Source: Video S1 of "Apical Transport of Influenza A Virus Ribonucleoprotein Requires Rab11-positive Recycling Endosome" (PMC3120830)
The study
The authors ask how newly made viral ribonucleoproteins (vRNPs: viral RNA, polymerase and nucleoprotein NP) travel through the cytoplasm of infected cells, using live imaging, Rab proteins and immunoprecipitation.

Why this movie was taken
To follow unmodified vRNPs live. MDCK cells (canine kidney epithelium) were infected with the PR8 strain; at 3.5 h post-infection, two labelled antibodies were transfected in; medium was changed for imaging at 7 h. Red: anti-NP mAb61A5, which prefers vRNP complexes. Green: non-specific control antibody. Yellow (both) is treated as non-specific antibody signal, red alone as vRNP. Spinning-disk confocal, 60x. Four parts run one after another: (1) colour merge, 25 images, channels taken alternately at 250 ms each; (2) grey, mAb61A5 only, 100 images at 250 ms, taken immediately after; (3) part 2 after bleach correction, mean-image subtraction and contrast correction; (4) the processed images with manual tracks (numbers, coloured lines, open circles at current positions). Parts 2 to 4 show the same recording. Elapsed seconds are printed; no scale bar is given.

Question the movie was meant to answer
How do the vRNP signals behave over time in the cytoplasm of a living infected cell?

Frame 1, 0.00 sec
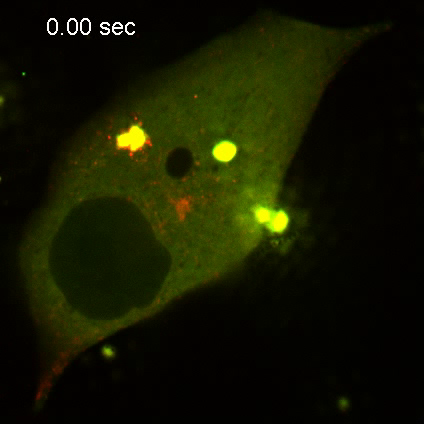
This MDCK cell is probably exporting new influenza genomes and gathering them in its cytoplasm. In other work, each of the eight RNA segments is packaged with NP and polymerase in the nucleus, leaves through nuclear pores by the CRM1 pathway, collects near the microtubule-organizing centre, and reaches the plasma membrane for budding with help from Rab11 recycling endosomes. The experiment asks how these cytoplasmic vRNPs move, using antibody rather than a fusion tag so that the viral proteins stay unmodified.

Both antibodies fill the cytosol diffusely but stay out of the nucleus, as expected for IgG too large to diffuse through the pores. The dark nucleus therefore says nothing about vRNPs inside it. A small round vacuole-like compartment also excludes them. The large bodies carrying both antibodies are probably transfection aggregates, some inside the cell and some at its edge.

Signal from mAb61A5 alone, taken as vRNP, forms an irregular cluster beside the nucleus, plausibly at the pericentriolar recycling compartment, though no Rab11 or centrosome marker confirms this. Fine puncta are scattered beyond it, around one aggregate and into the tapered cell ends, especially the one nearest the nucleus. vRNPs thus already occupy both perinuclear and peripheral cytoplasm; one frame cannot show whether they move.

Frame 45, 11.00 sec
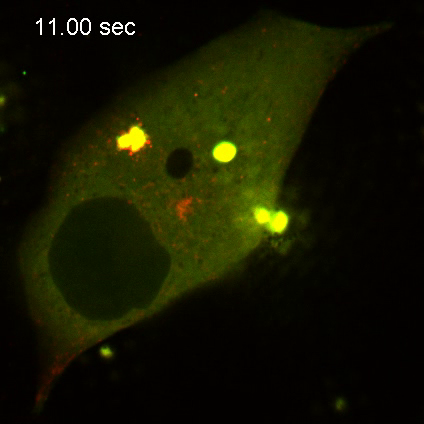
The cell's cytoplasmic vRNPs behave as at least two populations: a stable perinuclear pool and individual puncta, some of which change place or visibility within seconds. The cluster beside the nucleus keeps its position while its outline loosens and re-forms slightly, as expected if vRNP-carrying membranes are rearranging or exchanging there, though exchange itself is not resolved.

Among the scattered puncta, one in the broad cytoplasm away from the nucleus barely shifts over 11 s, and those around the aggregate also largely hold their places, probably tethered or paused. By contrast, a punctum near the far side of the cell is absent at first, shows faintly from about 4 s, and sharpens into a compact, bright spot by 7.5 s, within about a spot's width of where it first appeared; it then stays nearly still. It has no comparable control-antibody spot, so it counts as vRNP. Its sharpening almost in place suits a carrier rising into the thin focal plane, or gathering vRNPs there, better than one running in along the plane. Sustained directed transport is therefore not yet shown.

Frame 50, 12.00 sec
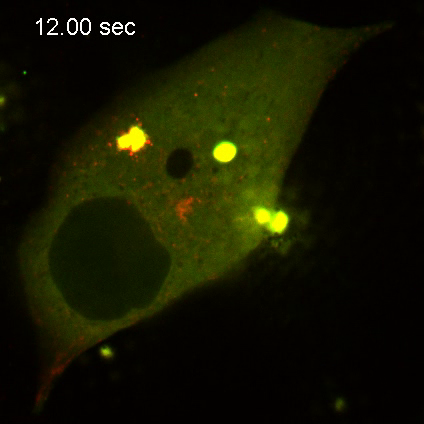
Most of the vRNPs stay in place over this second, as expected if they are tethered, paused or held in a compartment. The perinuclear cluster keeps its branched form, and the isolated puncta in the broad cytoplasm and those around the aggregate barely shift. Free particles of vRNP size would probably wander visibly in this time, so the stillness suggests attachment to membranes or cytoskeleton, though neither is labelled.

One signal does change: between two of the stationary puncta, an elongated mAb61A5 spot resolves by about 11.5 s into a compact dot with a fainter partner touching it, and both remain at 12 s. The same place already held two dots at about 10 s, so this is probably a pair of vRNP carriers, or one small carrier with two vRNP-rich parts, that turns and shifts in brightness without separating.

Long-range transport remains undemonstrated. With mAb61A5 sampled only every 0.5 s here, a fast, brief run could appear merely as a spot vanishing or appearing.

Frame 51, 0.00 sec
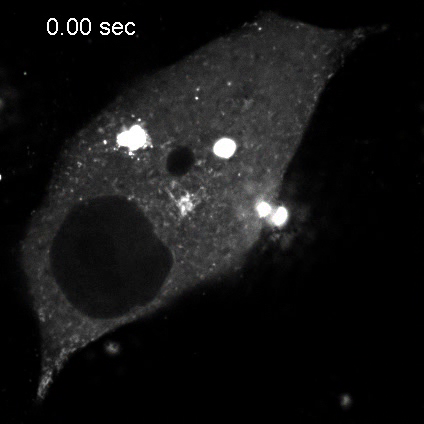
The infected cell keeps its perinuclear vRNP pool across the switch to the mAb61A5-only recording, whose clock restarts at zero. The cluster beside the nucleus is still there, and at this contrast it appears as a knot with thin arms running toward the vacuole and outward. vRNPs may lie along tubular recycling membranes or be aligned on microtubules converging there, but neither is labelled. The arms may have been too faint to see in the merge, so they are not evidence of new growth.

At least one punctum in the broad cytoplasm seems to persist close to its earlier place, supporting tethering or pausing. The isolated one nearer the far edge is no longer evident; it may have moved away or left the focal plane. Many fainter puncta and short streaks now show throughout the cytoplasm and in both tapered ends.

Without the control channel, the large aggregates and diffuse cytosolic antibody must still be discounted as non-specific. Sampling every 250 ms should now reveal brief runs.

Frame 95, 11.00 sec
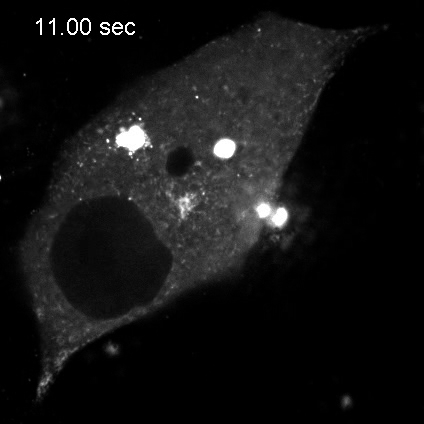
The vRNP pool beside the nucleus stays anchored for 11 s while its edges remodel. The cluster's core holds its place. The thin arm toward the vacuole dims modestly toward 11 s without disappearing, which a slight focus change could explain. On the outer flank, a loose loop reaching out from the cluster shrinks over about 9 s, while the weaker, elongated signal at its tip, present from the start, condenses into a compact punctum, shifts by one or two spot widths and then holds still. This suits vRNPs concentrating on a recycling-membrane extension that retracts or pinches, although no membrane is labelled.

In the broad cytoplasm, one bright punctum hardly shifts, which strengthens the case for tethering, while two neighbours blur and dim late, probably leaving the focal plane. Between the round aggregate and the cell edge, another punctum holds until about 6 s, becomes a short streak at 6.5 s and leaves its site; a dot appears slightly inward at about 10.5 s and starts moving outward. The streak is probably a carrier setting off, but the gap between the two sightings prevents a firm link.

Short streaks become clearer along the margin near the far tapered end; they may be carriers lined up on peripheral filaments or blurred by motion during exposure.

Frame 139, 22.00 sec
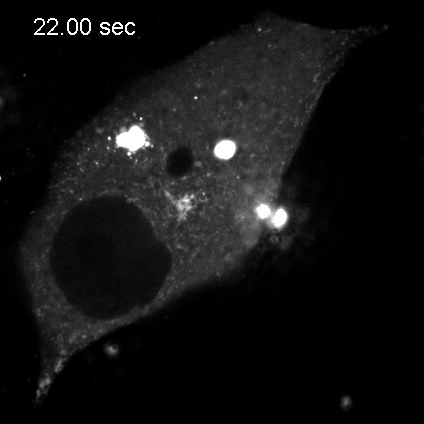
At least one vRNP carrier makes a short directed run that can be followed here. The dot between the round aggregate and the cell edge moves slightly outward until about 11.75 s, pauses to about 13.25 s, then advances about three spot widths toward the margin by 14.5 s and fades. That is near 1 µm/s if the nucleus is 10–15 µm wide, in keeping with motor transport. A second dot a little farther in stays put throughout, so the mover is not field drift.

The perinuclear pool keeps its core. Its arm toward the vacuole is weakest at about 12–13 s, then sharpens into a clear line by about 18 s and is stronger still at 22 s. vRNPs may be loading onto a tubule or track, but the aggregate at the cell edge brightens too, so a focus change explains part of this.

The bright punctum in the broad cytoplasm keeps its place and strength over the whole 22 s, so it is probably tethered. A neighbour is sharp from about 14.5 to 18 s, then blurs and is gone by 21 s, more like passage through the focal plane than transport. A punctum at the nuclear rim stays compact to about 19 s, then becomes a short streak in place.

Streaks along the far margin look more continuous, hinting at alignment on peripheral filaments.

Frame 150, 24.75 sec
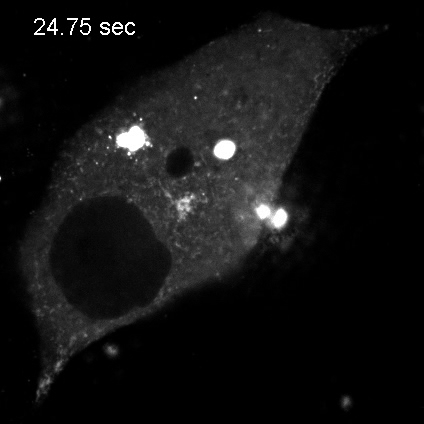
The infected cell ends this recording with its vRNP distribution essentially unchanged. The perinuclear cluster, its arm toward the vacuole and the punctum at its outer flank all persist, with fluctuations along their edges too small to call remodelling. At least over 25 s, the pool beside the nucleus therefore neither empties nor visibly grows. It could be a static store, or one whose arrivals and departures balance.

The bright punctum in the broad cytoplasm again stays put, consistent with tethering, although an inert antibody clump would look the same without the control channel. The streak at the nuclear rim weakens without travelling along the envelope, so the earlier suggestion of a carrier starting to move there gains no support. Along the far margin, fine spots still line up, but none can be followed as a run.

Any fast-moving vRNPs are probably faint, brief signals hidden beneath this stationary material and the diffuse antibody.

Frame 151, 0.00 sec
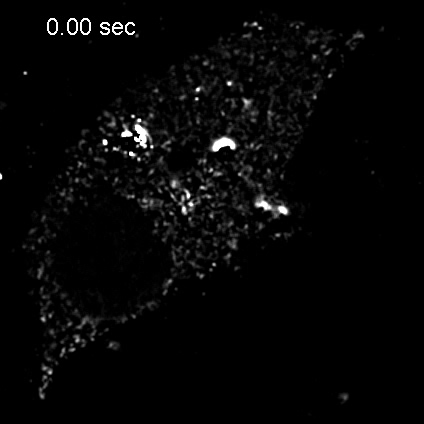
The cell has not changed here: the same recording restarts with its average image removed, so what remains is mAb61A5 signal that was locally stronger at this moment than over the whole 25 s. Fine spots and short curved segments of this signal occur throughout the cytoplasm and into both tapered ends, but are nearly absent from the nucleus and vacuole. vRNPs are thus probably redistributing across most of the cytoplasm, although fluctuation of the diffuse antibody would also be confined there.

The perinuclear pool loses much of its continuous glow and leaves short bright segments, as expected for a lasting store with a changing component. Aggregates reduced to crescents, and residues from debris outside the cell, reveal a slight field drift or focus change. The drift is only a small fraction of a spot's width, too little to have made the cluster's loop shrink or its flank punctum shift, but focus could have changed how strongly its arms show.

Three puncta in the broad cytoplasm stand out, probably including the two neighbours that later faded. Whether the fainter spots travel needs successive frames.

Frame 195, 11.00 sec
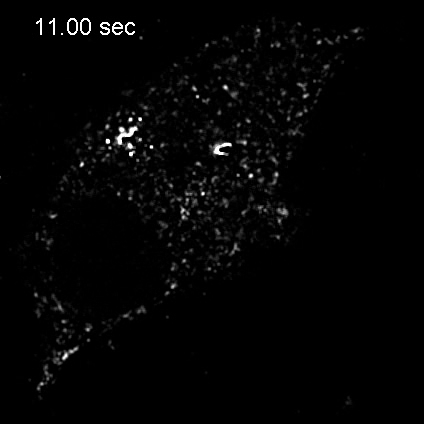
Most faint mAb61A5 signals turn over within a second or two, while a minority remain held in place. With the static signal removed, the pattern across the cytoplasm loses about half its similarity to itself in 1.25 s and about 60% in 2 s, as expected if carriers run, jiggle or cross the thin focal plane. The nucleus shows far weaker flicker, so camera noise is not the cause. The control antibody, however, fluctuated about half as strongly and with similar persistence in the two-antibody part, so part of this turnover is diffuse antibody stirred or displaced by moving organelles rather than vRNPs.

The paired puncta in the broad cytoplasm keep nearly the same places. One hardly changed strength before subtraction, so its flicker here is produced by the processing; the other truly dimmed. Puncta at the cluster's outer flank and at the nuclear rim are bright from about 5.5 s. Both were already present at 0 s before subtraction, so they are resident carriers that brightened or sharpened, not new arrivals.

The perinuclear cluster's short segments rearrange and dim. The aggregate residue at the cell edge fades in parallel, so a drift in position or focus toward the average explains part of this; it is not evidence that the pool is emptying.

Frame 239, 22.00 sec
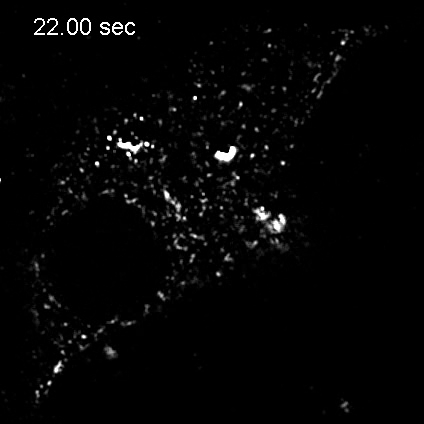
The infected cell keeps its perinuclear vRNP pool, and one carrier outside it makes a directed run. A punctum between the round aggregate and the far edge advances slightly, pauses from about 11.75 to 13.25 s, then moves about three spot widths toward the margin by 14.5 s and fades. The same spot follows this course before subtraction, so it is a moving object rather than a product of the processing.

Other fine signals continue to change within about 2 s. A curved segment near the pool at 12.75 s is gone by 14.75 s, possibly a carrier on a filament or tubule. From about 18 s, an elongated segment persists beside the nucleus through 22 s, matching the cluster's arm that strengthened in the raw recording. It brightens along with the aggregates and debris outside the cell, whose residues strengthen from 16.5 s. Drift or refocusing away from the average image therefore explains at least part of it. The far margin's aligned spots may likewise partly be a shifted cell edge.

Of the paired puncta, one is compact to about 18 s and lost by 22 s, probably leaving the focal plane; the other stays in place, and its apparent flicker reflects the subtraction, since it was steady before it. This is as expected for tethering.

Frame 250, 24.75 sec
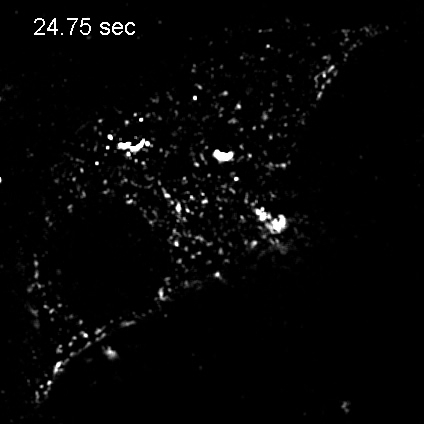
The vRNPs beside the nucleus stay in place to the end of the recording, while fine signals around them keep changing, as expected if most of the pool is held and a mobile fraction moves through the surrounding cytoplasm. The elongated segment attributed to the cluster's arm looks beaded, its parts joining and separating until two stand clearly apart by about 24 s. This fits discrete carriers strung along one tubule or filament better than a uniform tube, though neither structure is labelled and subtraction exaggerates small gaps. Closer to the nucleus, a curved segment gives way to a compact punctum over the same period.

Between the round aggregate and the one at the cell edge, a punctum stands out more strongly near the end. Before subtraction it was present with nearly constant strength throughout the recording and shifted about half a spot width just before the end, so it is a long-tethered carrier moving off its average place, not an arrival or a gain of vRNPs.

Spots also line up along the cell margin near the tapered end beside the nucleus. Transport along peripheral filaments is possible, but the aggregates' residues reshape too, so a slightly shifted edge could produce this line. No directed run was followed in this short interval.

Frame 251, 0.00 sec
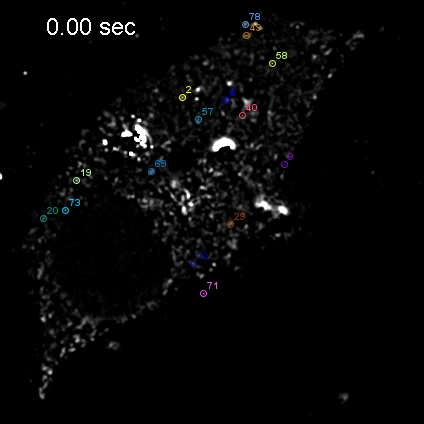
The cell has not changed: the same recording restarts, now with hand-picked vRNP candidates circled. About fifteen are marked at this first moment, mostly on faint spots near the nuclear rim, beside one aggregate, through the broad cytoplasm and close to the cell margins. If these prove mobile, moving vRNPs would be spread through the cytoplasm rather than confined to one route from the perinuclear pool.

The cluster itself carries no circle, and neither do the brightest puncta in the broad cytoplasm. This fits the earlier guess that moving vRNPs are fainter than the anchored ones, although crowding and glare would also deter tracking there. One circle lies just beyond the apparent edge near the nucleus, perhaps over thin peripheral cytoplasm.

Track numbers reach at least 78, so many tracks probably begin later. No paths are drawn yet, and manual selection favours movers, so these tracks cannot give the mobile fraction.

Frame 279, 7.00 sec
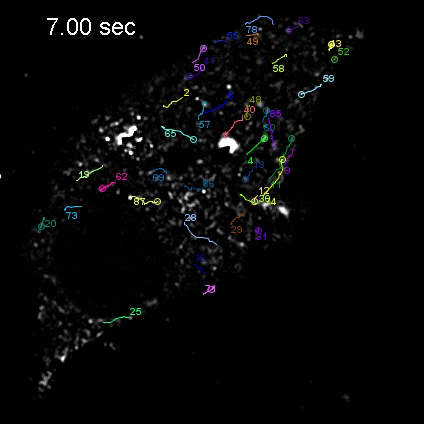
Some vRNPs in this cell make short, directed runs through the cytoplasm. Track 28 is marked beside the lower tip of the perinuclear cluster at 2.5 s, lingers until about 3.25 s, then covers about a quarter of a nuclear diameter, away from the nucleus, by 5.5 s. Track 86 starts at the stationary punctum on the cluster's outer flank and moves along the cluster's edge toward the vacuole, leaving that punctum in place. Near the far margin, 85 and 9 move in opposite directions in neighbouring lanes, and 11 and 74 follow nearly parallel paths toward the far tapered end. Transport is thus neither simply outward nor along a single route.

Movement is intermittent: 65 hardly shifts until after 4.75 s and then runs, 78 creeps, pauses and then moves in an arc after about 5 s, and 43 stays confined. Stop-and-go runs, many of them curved, suggest motor-driven vesicles on microtubules more than free diffusion; Rab11 endosomes are plausible carriers from other work, but neither is labelled here.

Finished paths stay drawn, so their accumulation does not mean transport is increasing. The links are manual, mostly between spots barely above background.

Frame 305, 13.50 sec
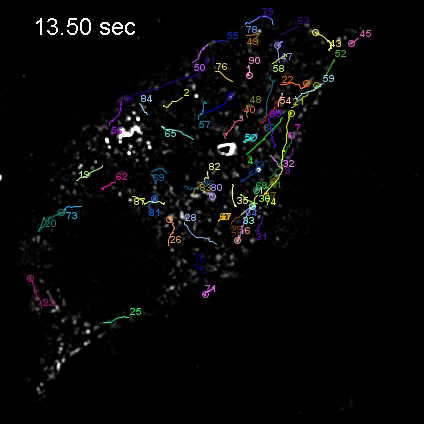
VRNPs continue to run in stops and starts, and this interval adds evidence that they share lanes. Candidate 12 runs from near the far margin toward the nuclear end of the cell, 64 then follows almost the same line, and 33 travels it the opposite way. Two-way use of one path is what microtubules carrying opposing motors would give, and is hard to explain by diffusion.

Candidate 13 appears to reverse: after moving inward between the aggregates it lingers to about 10 s, then runs back outward, pausing from about 11.75 s. Its inward leg is faint, but the outward one can be followed in the unprocessed recording, making it one of the better-supported movements.

Candidate 41 waits until about 8 s, then moves steadily along the cell margin toward the nuclear end, covering roughly half a nuclear diameter in 5.5 s. If the nucleus is 10–15 µm wide, that is near 1 µm/s, within motor range. Along the opposite margin, 74 advances toward the far tapered end, then nearly stalls after 11.25 s.

Candidate 43, earlier called confined, departs in an arc after 11.25 s, so it was paused rather than permanently tethered. Movement thus remains widespread without an evident net outward flow, although these are hand-selected tracks.

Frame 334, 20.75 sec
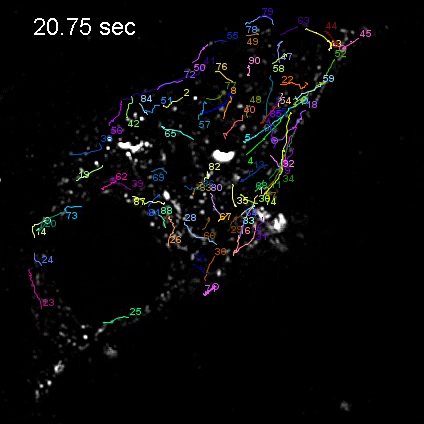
VRNP carriers keep making runs, and another reverses, which favours bidirectional motor transport over drift or diffusion. Candidate 16 moves along the lane used by 12 and 64, toward the cell margin nearest the nucleus, until about 15 s. It then lingers and edges back for about 2 s before running away along a neighbouring line toward the aggregate at the cell edge. Opposing motors on one vesicle, or a switch between microtubules during the pause, could do this; neither is labelled.

Candidate 5 jiggles near one aggregate, then runs fairly steadily from 13.5 s toward the far tapered end, covering about half a nuclear diameter in 7 s, again near 1 µm/s if the nucleus is 10–15 µm wide. Candidate 18 heads the other way along the far margin and then hooks inward, while 72 retraces part of 41's marginal path in the same direction, supporting shared tracks. Candidate 71, at the margin near the nucleus, only creeps, moving a few spot widths in 7 s.

The signal intensifying beyond the cluster, near 31, is weak evidence of vRNP accumulation, because aggregates and debris outside the cell change with it, indicating drift or refocusing.

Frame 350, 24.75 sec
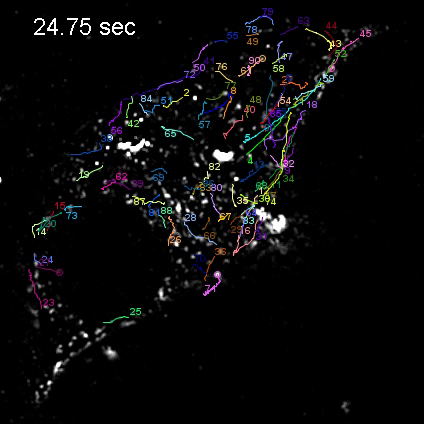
VRNP carriers are still making short, intermittent runs in different directions as the recording ends. Candidate 61 moves outward past 90, covering about a quarter of a nuclear diameter in 3 s, again near 1 µm/s if the nucleus is 10–15 µm wide. Candidate 45 heads back from the far tapered end, retracing the lane of 52 in the same inward direction, while 5 comes outward along the margin to within a few spot widths of it. Two-way traffic on this stretch of margin therefore persists. A newly marked signal beside 24 runs inward over the edge of the nucleus, probably in cytoplasm above or below it, since the antibody stays out of the nucleus.

Candidate 71 keeps creeping, and in its last step is placed on a bright spot that had already been sitting beside it. This could be two carriers meeting, but a mistaken link is as likely.

The brighter aligned spots in the tapered end beside the nucleus strengthen along with aggregates and debris, so drift or refocusing may contribute. Overall, the tracks favour motor-driven vesicles on microtubules, plausibly Rab11 endosomes. Proof needs labelled Rab11 and microtubule disruption, and vertical movement toward the apical membrane is invisible in this plane.

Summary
In this infected MDCK cell, viral genomes appear to occupy a lasting perinuclear store and a mobile cytoplasmic population. In the two-antibody part (0–12 s), mAb61A5-only signal forms a cluster beside the nucleus, with puncta scattered to both tapered ends. Mock-infected cells in a companion movie have essentially no such spots, which supports their viral origin. In the mAb61A5-only recording (0–24.75 s), the cluster keeps its position and total signal, and one bright punctum stays almost fixed, probably tethered. On the cluster's flank a loop shrinks while the signal at its tip condenses into a punctum; changes in its arms are partly focus. Mean subtraction reveals a fine pattern that loses about half its similarity in 1.25 s, though the control antibody also fluctuates, about half as strongly.

One run is visible before any processing: a dot near the aggregate at the cell edge pauses from about 11.75 to 13.25 s, then moves outward until 14.5 s. Manual tracks add others: 28 leaves the cluster region after about 3.25 s, 65 waits until after 4.75 s, 41 follows the margin after about 8 s, 13 and 16 appear to reverse (near 10 s and 15–17 s), and 61 moves outward near the end. Opposite directions and shared lanes suggest motor-driven vesicles on microtubules. In other work vRNPs join Rab11 recycling endosomes near the microtubule-organizing centre (PMC3814596), but neither structure is labelled here. Whether the store supplies the movers is unresolved.

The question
Partly answered. Cytoplasmic vRNP signals are mixed: some persist in place, while others move intermittently, often along curved paths, in several directions and sometimes along shared lanes. The two-antibody frames (0–12 s) support vRNP identity for the cluster and some puncta. The raw frames at 0–24.75 s show persistence and one clear run (10.5–14.5 s), the subtracted frames reveal changing signals, and the tracked frames from 7 to 24.75 s show the variety of runs best.

The movie does not establish the carrier, motor, mobile fraction or net flow. A companion movie with labelled tubulin shows a mAb61A5 spot held for over 30 s and then running, partly beside a labelled filament. Yet in A549 cells nocodazole slowed Rab11A strongly while affecting the movement of polymerase-tagged vRNPs much less (PMC6946661), so microtubules may not be the only route. Tracks were selected by hand, mostly from faint spots, in one plane of one cell, without a simultaneous control channel. Speeds near 1 µm/s rest on an assumed nuclear size.

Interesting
1. Many tracks overlap along the margin leading to the far tapered end, in both directions. This could be a microtubule bundle serving two-way traffic. Confidence is moderate, since tracking was selective. Test by labelling microtubules and Rab11, tracking automatically, and adding nocodazole.

2. The tapered end beside the nucleus is rich in mAb61A5-only signal at 0 s in the merge and keeps bright spots to 24.75 s, yet carries almost no tracks. vRNPs may dock or accumulate there, perhaps near budding sites. Confidence is low to moderate: crowding could deter tracking, and thin cytoplasm could favour detection. Test by photobleaching recovery, with markers for HA, M2 and Rab11, in three dimensions.

3. mAb61A5-only puncta ring the irregular aggregate but not the round one. They could be vRNPs trapped on surrounding membranes, or specific antibody separated from the transfection complex. Aggregates in the mock-infected cells of the companion movie lack such a ring, which favours vRNPs, but only two cells are shown. Test with more uninfected transfected cells, swapped dyes, viral RNA FISH, and LAMP1 or galectin-3 labelling.

